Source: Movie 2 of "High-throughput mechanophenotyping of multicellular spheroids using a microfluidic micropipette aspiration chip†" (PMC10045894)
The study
The authors build a PDMS chip that performs micropipette aspiration on up to eight cell spheroids in parallel, and use it to study the viscoelastic behaviour of spheroids made from different cell lines.

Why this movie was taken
It covers both an aspiration and a pressure-release measurement, the latter normally used to derive a critical pressure. Spheroids are made of NIH3T3 mouse embryonic fibroblasts, with no fluorescent marker; imaging is brightfield (5x objective, 37 °C). Eight pockets, each 250 µm wide, lie side by side along the bottom; each opens upward into an aspiration channel 50 µm wide and about 50 µm tall. The part of a spheroid inside a channel is called its tongue. Hydrostatic pressure of 1500 Pa is applied for about the first 10 min, then the pressure gradient is removed. The printed clock runs from 0 to 14 min 4.6 s over 170 frames, about 5 s apart. Scale bar 200 µm.

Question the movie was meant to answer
How do the spheroids and their tongues behave while pressure is applied and after it is removed, and can that behaviour be measured over time?

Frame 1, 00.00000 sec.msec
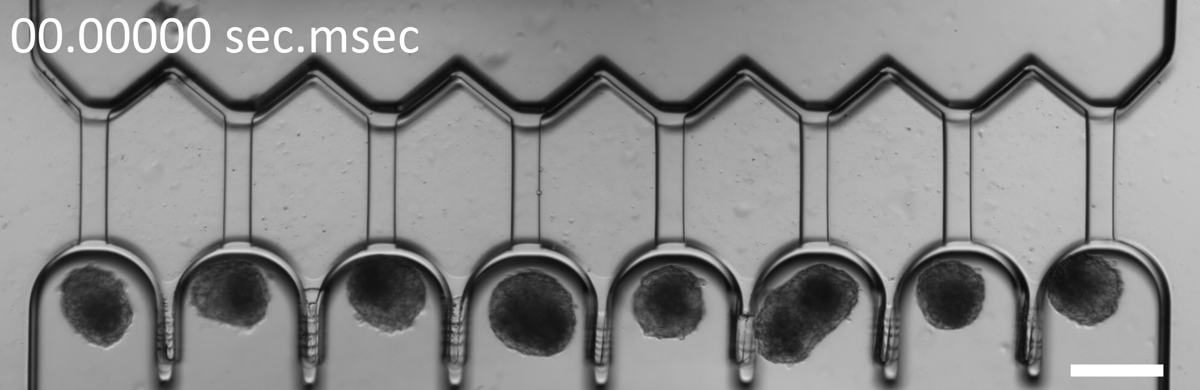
Each pocket holds a small tissue built by NIH3T3 fibroblasts, which in aggregates generally bind one another through cadherins and through integrins on the matrix they secrete, while actomyosin keeps the cell cortex under tension. Together, adhesion and contractility give a spheroid an effective surface tension that rounds it up. Under suction, such tissues typically behave as viscoelastic material: cells and their cytoskeleton stretch within seconds, then the tissue creeps for minutes as cells deform further and slide past neighbours. The 1500 Pa pressure will test how far each spheroid is drawn into its channel, and its removal will test how much of that strain was stored elastically or is pulled back by surface tension, rather than lost to flow.

At time zero the tissues are essentially undeformed. All eight channels are empty, with no tongues, and most spheroids still sit a little below the channel mouth, so suction cannot yet act on a sealed tissue surface. Most are compact and roughly round, about 150–180 µm across, with individual cells roughening the rim; the dark centres mainly reflect tissue thickness and do not show necrosis. The sixth pocket holds an elongated body with two dark centres, probably two spheroids that have partly fused, so its response may differ.

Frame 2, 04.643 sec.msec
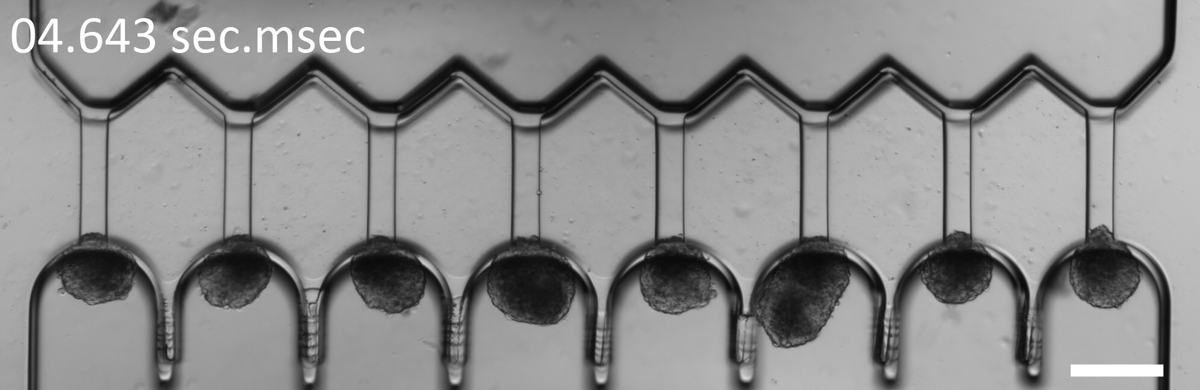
Within one frame interval, suction has drawn all eight spheroids up against their pocket roofs, and their surface cells are beginning to enter the channels. Much of this displacement is whole spheroids carried by fluid flow. The tissues also deform: their upper surfaces have lost their free curvature and mould to the roof, while their lower sides stay rounded. With the tissue now covering the mouth, the pressure difference should act mainly across the tissue, although some leakage is possible.

Most tongues are short and blunt, roughly 10–20 µm, with uneven fronts that suggest individual cells bulging inward; the eighth spheroid has the longest, a pointed tip. Deformation this fast probably reflects stretching of cell cortices and junctions, since neighbour exchange typically takes minutes. Seating and loading overlap here, so elastic strain cannot be cleanly separated. In the sixth pocket, the upper lobe plugs the mouth while the other hangs below, still joined to it.

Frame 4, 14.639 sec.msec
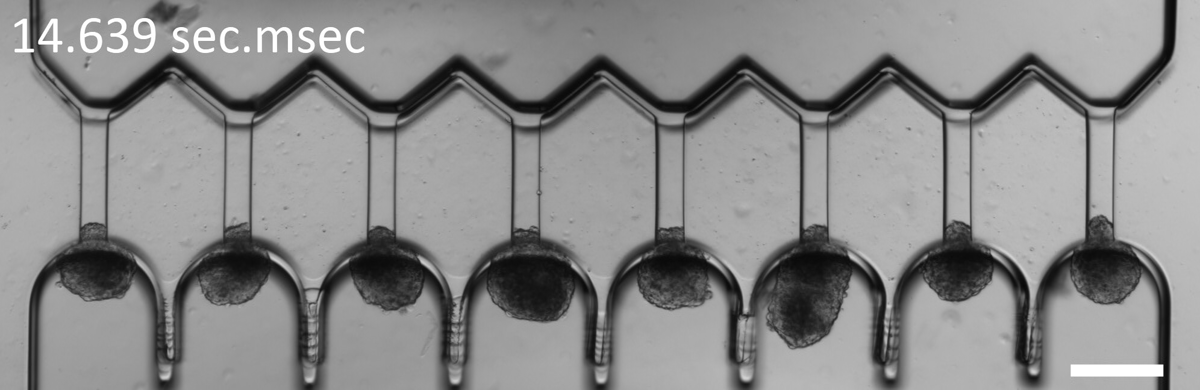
The spheroids are passing from rapid initial entry into slower creep: their tongues gain roughly 15 µm in the first five seconds, but only about 5–7 µm in the next five. At presumably steady pressure, this slowing fits cells and their actomyosin networks stretching against internal viscous drag, with junctions taking up load. Wall friction, continued seating or settling of the pressure could also contribute. Ten seconds is probably too short for much neighbour exchange.

All eight tissues now have measurable tongues, mostly about 30–50 µm long, with the eighth still longest. Their fronts differ: some are rounded caps, while the fourth and fifth are flatter and ragged, suggesting uneven local stiffness or adhesion among surface cells. The bodies barely shrink because so little tissue has entered.

In the sixth pocket, the lower lobe swings off the side wall toward the channel axis while staying attached, so part of that motion is pivoting of a coherent body rather than creep.

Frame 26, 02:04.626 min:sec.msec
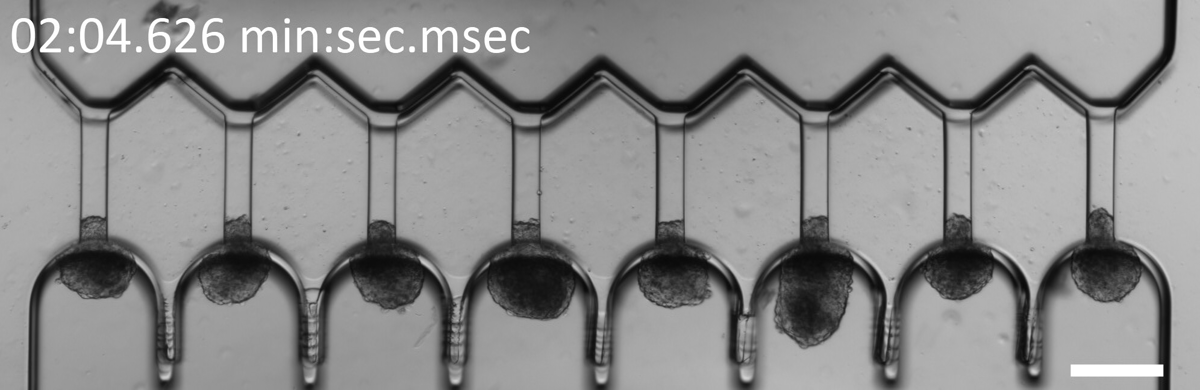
The spheroids have settled into slow creep. Over about 110 s their tongues gain only some 10–20 µm, averaging about 0.1–0.2 µm/s against more than 1 µm/s in the preceding seconds. In the sixth tongue, the clearest case, more than half of the roughly 18 µm gain comes in the first 35 s, and it advances little in the last 20 s. As pressure is presumably steady, the tissue is resisting more as it stretches, probably because junctions and actomyosin take up load while cells slowly deform and begin to slip. Wall friction rising with contact length is an alternative, and myosin-driven stiffening is possible but untested here.

The tongues stay continuous with their bodies, and no cells visibly detach, so adhesion withstands this load. Most tongues now span the channel; the eighth keeps its narrow tip and its lead, so early differences persist. In the sixth pocket, the lower lobe swings slightly further inward, mostly early, yet remains distinct, showing little rounding or further fusion.

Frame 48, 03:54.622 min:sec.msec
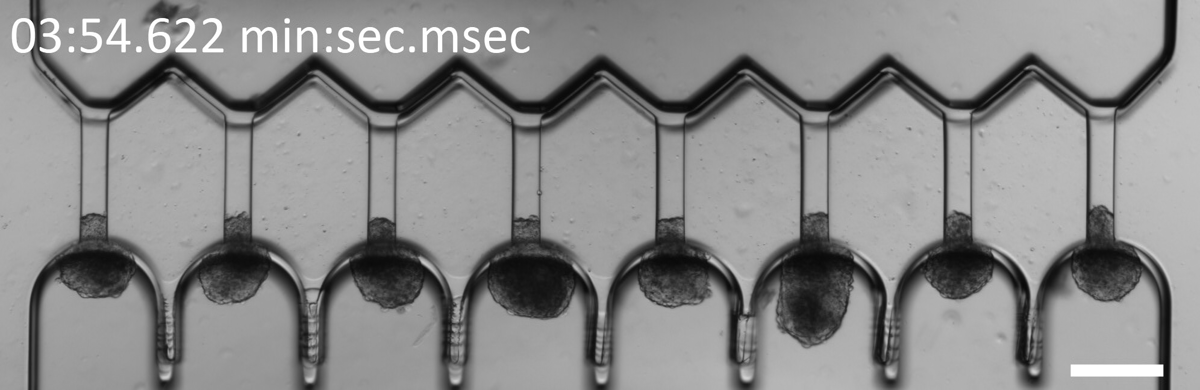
Creep slows but does not stop: over these 110 s all eight fibroblast tongues advance about 5–8 µm, near 0.05 µm/s, roughly two to three times slower than over the previous interval. The sixth gains most, about 8 µm, and is still moving at the end. If pressure is steady, the fading rate fits stretched cortices, cell junctions and surface tension taking up more of the load. The steady part that remains could be slow viscous flow, as cells deform irreversibly or slip past one another, or elastic strain that is still approaching its limit; growing wall friction or a partial loss of pressure could also slow the tongues. Recoil after release should help show how much strain was stored.

The tongue fronts keep their individual shapes and the bodies hardly shrink, so the leading cells probably keep their places, although exchange deeper in the tissue would be hidden. The eighth tongue remains the longest, and the two lobes in the sixth pocket stay joined but distinct, with no large further swing.

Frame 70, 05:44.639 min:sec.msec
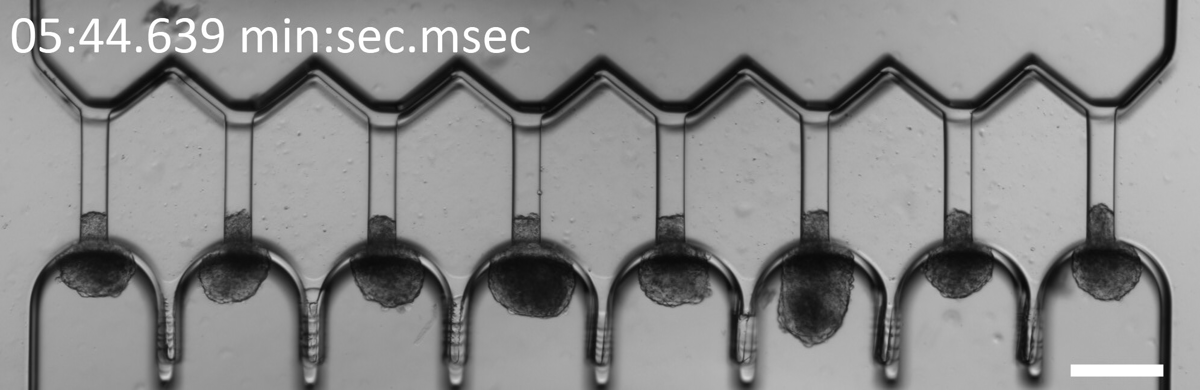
The spheroids keep creeping slowly under the suction. All eight tongues advance about 4–5.5 µm in 110 s, or 0.035–0.05 µm/s, only a little slower than before. Because every tongue moves forward at nearly the same rate while the chip stays still, this is real residual creep rather than arrest. Stretched cortices and junctions probably carry most of the load, while cells still yield slightly or slip at contacts. Very slow viscous flow would produce such a drift, but a late approach to elastic balance or wall friction cannot yet be excluded.

No tongue visibly retracts. In other spheroids, aspiration can trigger myosin-driven contractions that pull the tongue back; nothing that large appears here, although steady active tension would go unseen. The front outlines persist and no cells detach, so adhesion continues to hold the tissues together. The sixth spheroid's two lobes remain joined, without clear further fusion.

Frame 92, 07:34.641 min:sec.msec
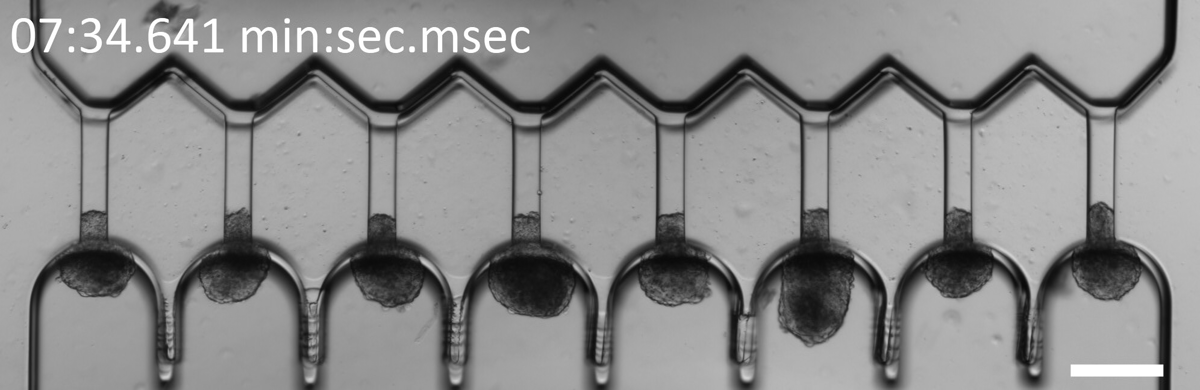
The spheroids still creep forward, more slowly. Over another 110 s every tongue advances about 3–4 µm, or 0.025–0.035 µm/s, and none visibly retracts. Cell contacts and the cytoskeleton, helped by surface tension and possibly wall friction, therefore resist most of the suction but do not hold the shape fixed. The rates are strikingly alike in tissues of different size and tongue length, the two-lobed sixth included, which suggests a shared material behaviour under a shared pressure. Viscous flow and a slow tail of elastic creep both remain possible.

The first spheroid's front keeps the same low cap and small cell-scale bumps throughout. The leading fibroblasts therefore probably keep their positions, with no sign of exchange at the front, though rearrangement deeper in the tissue would be hidden. The sixth spheroid's lobes also remain distinct, so fusion has not measurably progressed. Drift this slow makes a useful baseline: a clear retreat after pressure removal should stand out against it.

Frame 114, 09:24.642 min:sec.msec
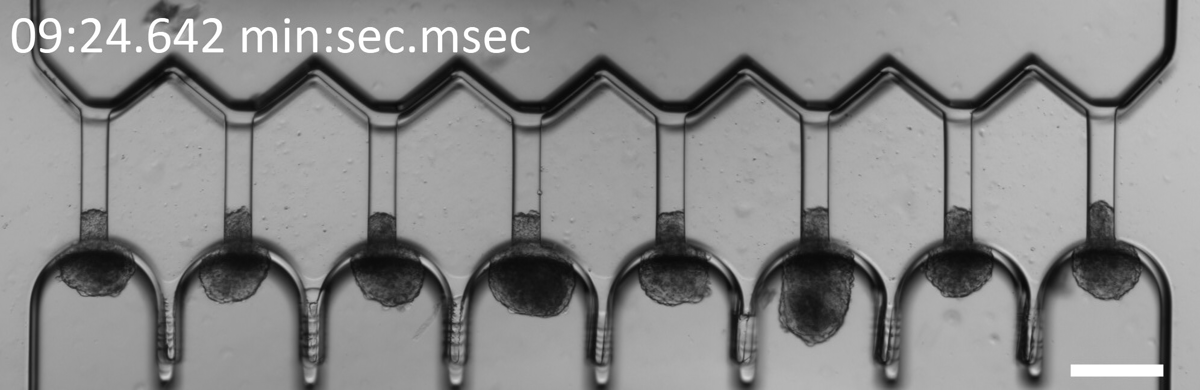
The spheroids go on creeping at an almost unchanged rate late in the loading phase. Over 110 s all eight tongues advance another 3–4 µm, about the same as in the previous interval, so the slowing has largely ended. A tissue that was only stretching elastically toward a limit should keep decelerating; a constant slow advance instead suggests viscous flow, with cells slipping or remodelling their contacts under load, although a second, very slow elastic relaxation could look the same over this time. None visibly retracts, and the leading fibroblasts of the first tongue keep the same low, bumpy cap, so neither a large contraction nor cell exchange at the front is evident.

Contact turnover is fast enough to contribute. In epithelial MDCK cells, E-cadherin stays at a junction for about four minutes on average (PMC4457789), so if fibroblast contacts are similar, nine minutes under load could let junctions remodel around the stretched shape and lose some stored elastic stress. The tissues should then recoil only partly when pressure is removed; if the strain is still mainly elastic, they should spring back further, unless wall friction or adhesion holds them. The sixth spheroid's lobes remain joined, without clear further fusion.

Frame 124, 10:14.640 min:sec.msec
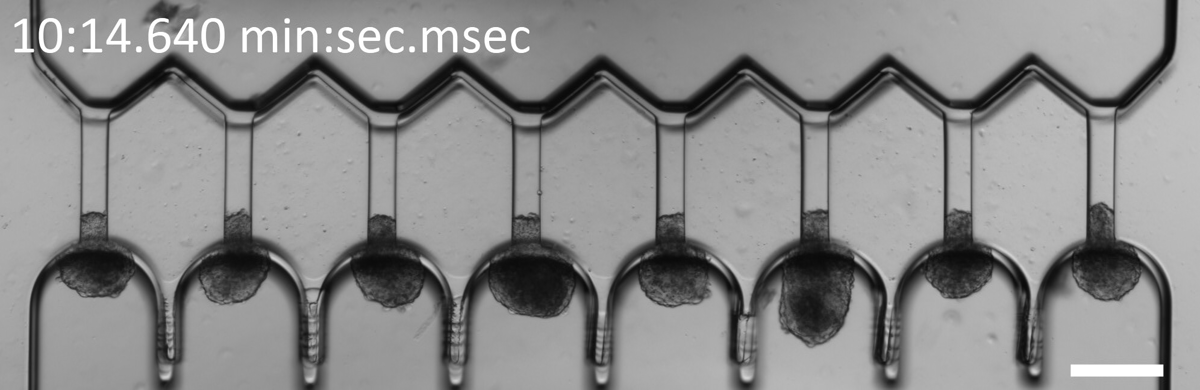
The spheroids have begun to recoil, consistent with removal of the pressure gradient. Their tongues hold still until 10:04.6; all eight then draw back about 2 µm by 10:09.6 and 5–6 µm by 10:14.6, reversing the earlier creep far faster than it advanced. The retreat is almost the same in every tissue, despite their different sizes and tongue lengths, so a shared fall in pressure probably sets its pace so far, rather than each tissue's own stiffness or wall contact.

The lower edges of the bodies move only about 1–2.5 µm deeper into the pockets, so most of this early retreat is shortening of the tongues. A response this fast points to stretched cortices and junctions releasing stored elastic strain, since cell sorting and new myosin activation usually take longer. Most of the tongue length remains, however. Pressure may still be falling, and viscous drag or wall friction could delay the rest; it is too early to say how much strain was lost to flow.

The front outlines are unchanged, so the leading cells move back together. Tongues and bodies stay continuous, and no cells visibly detach.

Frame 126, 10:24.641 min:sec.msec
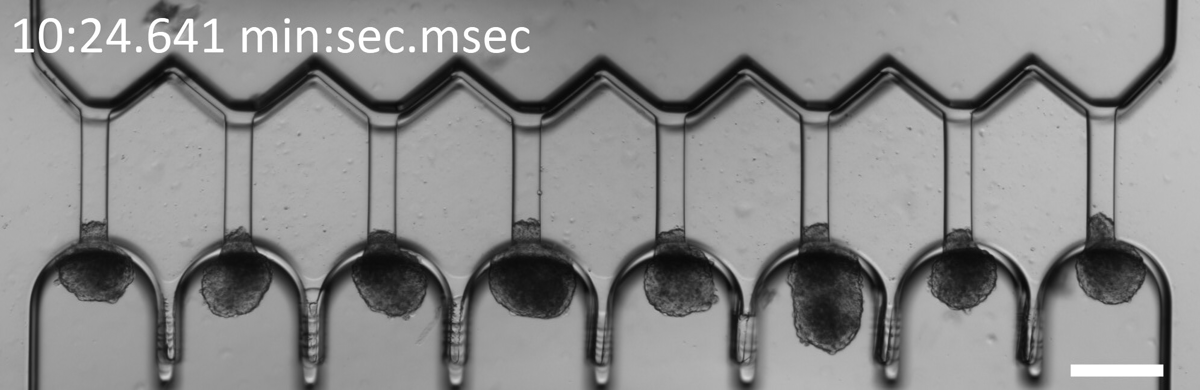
The spheroids are now recoiling strongly, so much of the strain was still stored or is being pulled back by surface tension. The second, third, fifth, sixth and seventh tongues retreat roughly 30–40 µm in ten seconds, about half of their length; the first and eighth lag at about 20 µm and the fourth at about 11 µm.

In all but the fourth, the recoil is faster in the second five seconds. A simply unloaded viscoelastic solid should recoil fastest at first, so pressure was probably still falling, or wall friction held the tongues until they slipped. A slight reverse flow is also possible, although in the study's companion movie an MCF10A tongue retracts just as quickly with 100 Pa of suction left on, so tissue forces can do this unaided.

The bodies move too. The same five tissues that recoil most also shift about 17–27 µm deeper into their pockets, and the seventh peels partly off its roof. Some retreat is therefore whole-tissue displacement, or tissue returning to the body, and not simply shortening of the tongue. Yet the seventh's tongue front becomes a dome and its body rounds, consistent with released junctional and cortical strain plus surface tension. The sixth spheroid's lobes stay joined, and no cells visibly detach.

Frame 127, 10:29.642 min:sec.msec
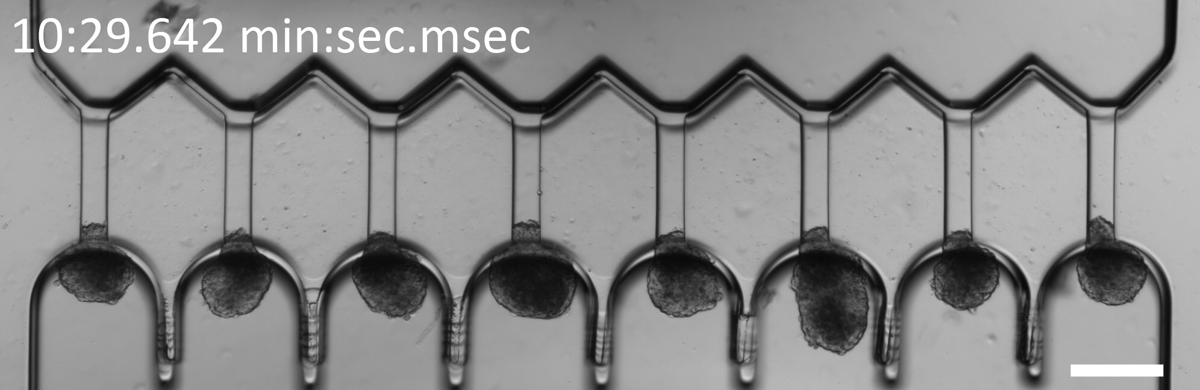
The spheroids are still recoiling, but much more slowly. Most tongue fronts draw back only about 2–5 µm in five seconds, near the resolution limit; the sixth, the clearest, retreats roughly 8 µm, while the seventh barely moves. After the preceding burst, this fits the fast elastic release in cell cortices and junctions giving way to slower relaxation limited by cells dragging on one another and on the wall. The end of a pressure transient or of a slip would look similar.

The bodies no longer move clearly deeper into their pockets; several shift sideways instead. The sixth spheroid's lower lobe swings about 15–20 µm toward the seventh pocket while its upper lobe stays in the mouth, so the joined tissue is probably tilting or bending as suction stops pinning it. The seventh's body also shifts sideways, and its freed shoulder bulges, perhaps surface tension rounding it. Residual tongues, roughly 20–30 µm in the sixth and seventh, show that shape recovery is incomplete.

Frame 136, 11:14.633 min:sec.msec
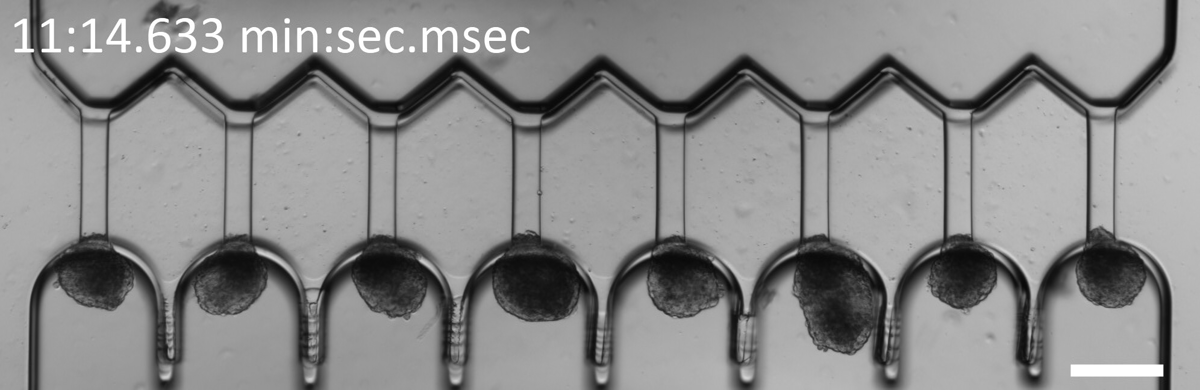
The spheroids are in the slow phase of recovery, as surface tension and remaining junctional strain probably draw tongue tissue back into the bodies against viscous drag between cells and friction at the wall. They split into two groups. The second, third, fifth and seventh, which recoiled most earlier, have little tongue left and retreat only about 6–9 µm in 45 s; the first, fourth, sixth and eighth still retreat about 16–23 µm, well below the earlier burst rate. The sixth loses roughly 16 µm, mostly in the first 20 s, and then slows as a low cap at the mouth.

The first and fourth spheroids, which lagged earlier, retreat about 22 µm, and their lower edges move about 8–11 µm deeper into the pockets. Some of this is therefore probably whole-body displacement, although returning tissue could also round the body. The variation suggests different wall contact or internal viscosity.

The eighth catches up by about 17 µm but keeps a short, narrow tip, so its front cells have not been fully reabsorbed. The sixth's lower lobe leans about 15 µm further toward the seventh pocket, but its lobes remain distinct. No cells visibly detach, so adhesion has survived loading and release.

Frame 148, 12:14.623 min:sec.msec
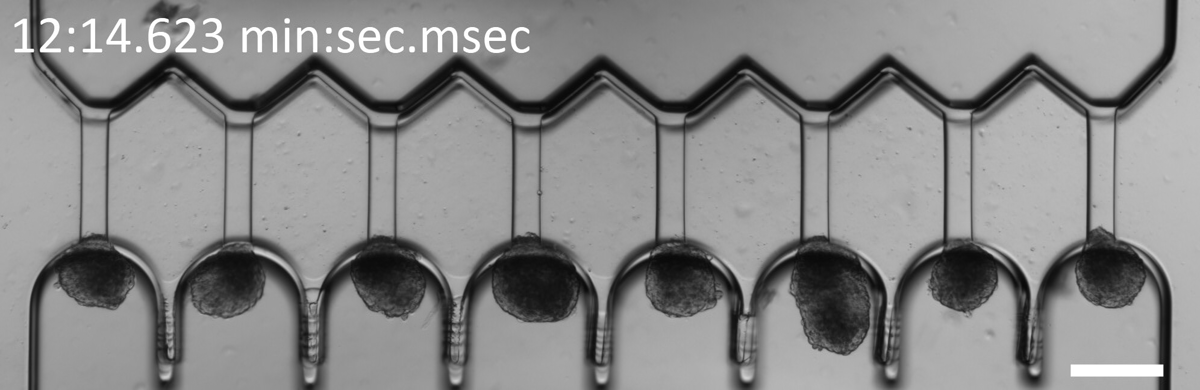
The spheroids have nearly finished their slow recovery. For about 55 s most tongue fronts retreat by only 1–2 µm, the fourth by about 4 µm, so the remaining surface tension and junctional strain are now too weak to overcome wall friction and internal viscosity quickly, or are nearly spent. The sixth's lower lobe swings back about 9 µm toward its own channel axis while its cap stays in the mouth, so the joined tissue is still settling.

In the last five seconds, the second and seventh spheroids abruptly back out of their channel mouths together, their bodies dropping about 7–9 µm and shifting slightly sideways, while the other six move by less than about 1 µm. Caps and lower edges travel together, so these are coherent bodies being displaced, not tongues retracting. Two tissues several pockets apart moving in the same five seconds suggests one shared cause, probably a small flow or pressure fluctuation acting on the two most loosely held spheroids; two wall contacts slipping independently is less likely.

The eighth retains its narrow tip, suggesting lasting deformation or wall adhesion. The sixth's lobes stay joined, without clear further fusion.

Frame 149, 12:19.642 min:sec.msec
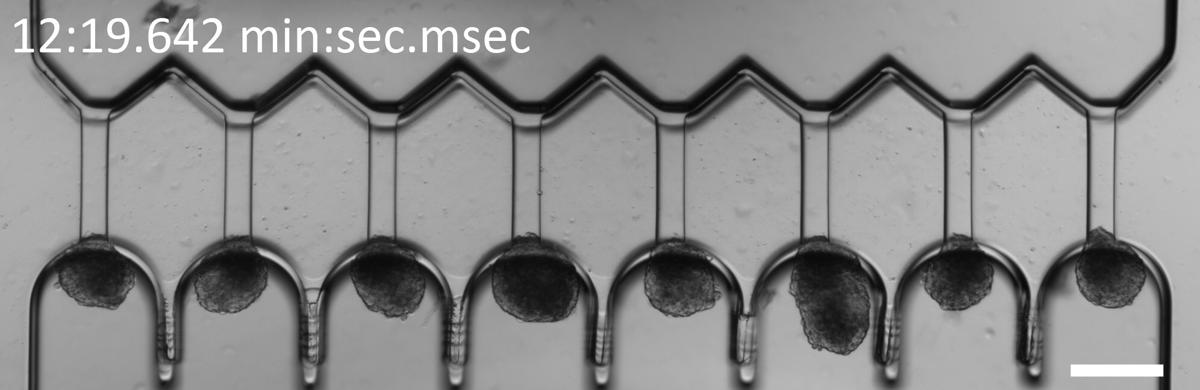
The second and seventh spheroids have moved back up against their channel mouths, which probably reflects an outside push rather than tissue relaxation. In five seconds the second's cap and lower body both rise about 10 µm, while its body shifts sideways toward the channel axis. Cap and base moving together means a coherent body is being carried, with little new strain. The seventh also rises, less, and shifts about 11 µm sideways, partly reversing its recent drop. Released elastic strain and surface tension should draw tissue out of a channel, so a small flow or pressure fluctuation toward the channels is the likelier cause.

The same two tissues dropped five seconds earlier, so both movements probably belong to one brief outward-then-inward fluctuation. The others barely move, so they are probably held more firmly by wall adhesion or a tighter seat. From here, front position alone is a poor measure of tissue recovery in loosely held spheroids.

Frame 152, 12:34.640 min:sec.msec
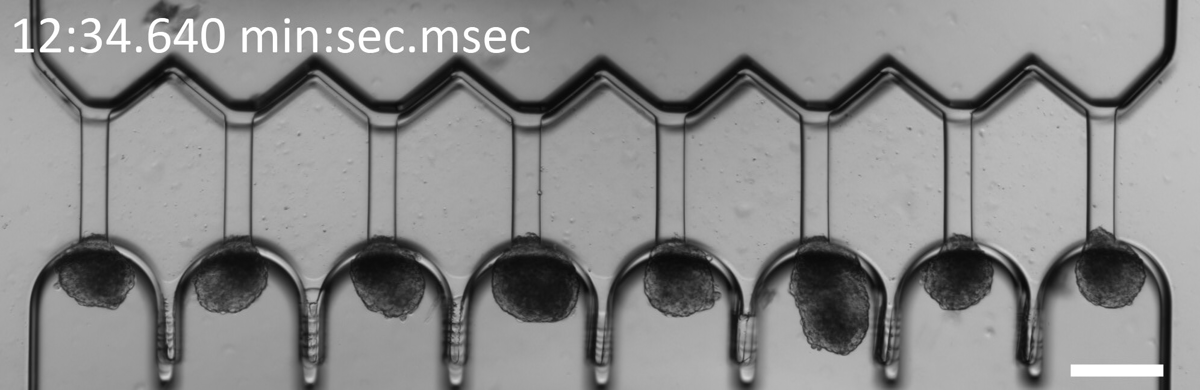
The spheroids do not visibly change over these 15 s: the second and seventh stay where they were carried, against their channel mouths, and the other six hold their positions relative to the channel walls. The push toward the channels therefore seems to have been brief, or what remains is balanced by contact with the roof. None of the tissues grows a new tongue, so any remaining pressure is too weak to stretch their cell cortices and junctions visibly.

The low caps and the eighth spheroid's pointed tip persist more than two minutes after release began. Surface tension is therefore reshaping these parts too slowly to resolve here, probably because cells have remodelled their contacts or still adhere to the wall; continued slow relaxation would be hidden over so short an interval. The sixth spheroid's lobes stay joined and tilted, without measurable further fusion.

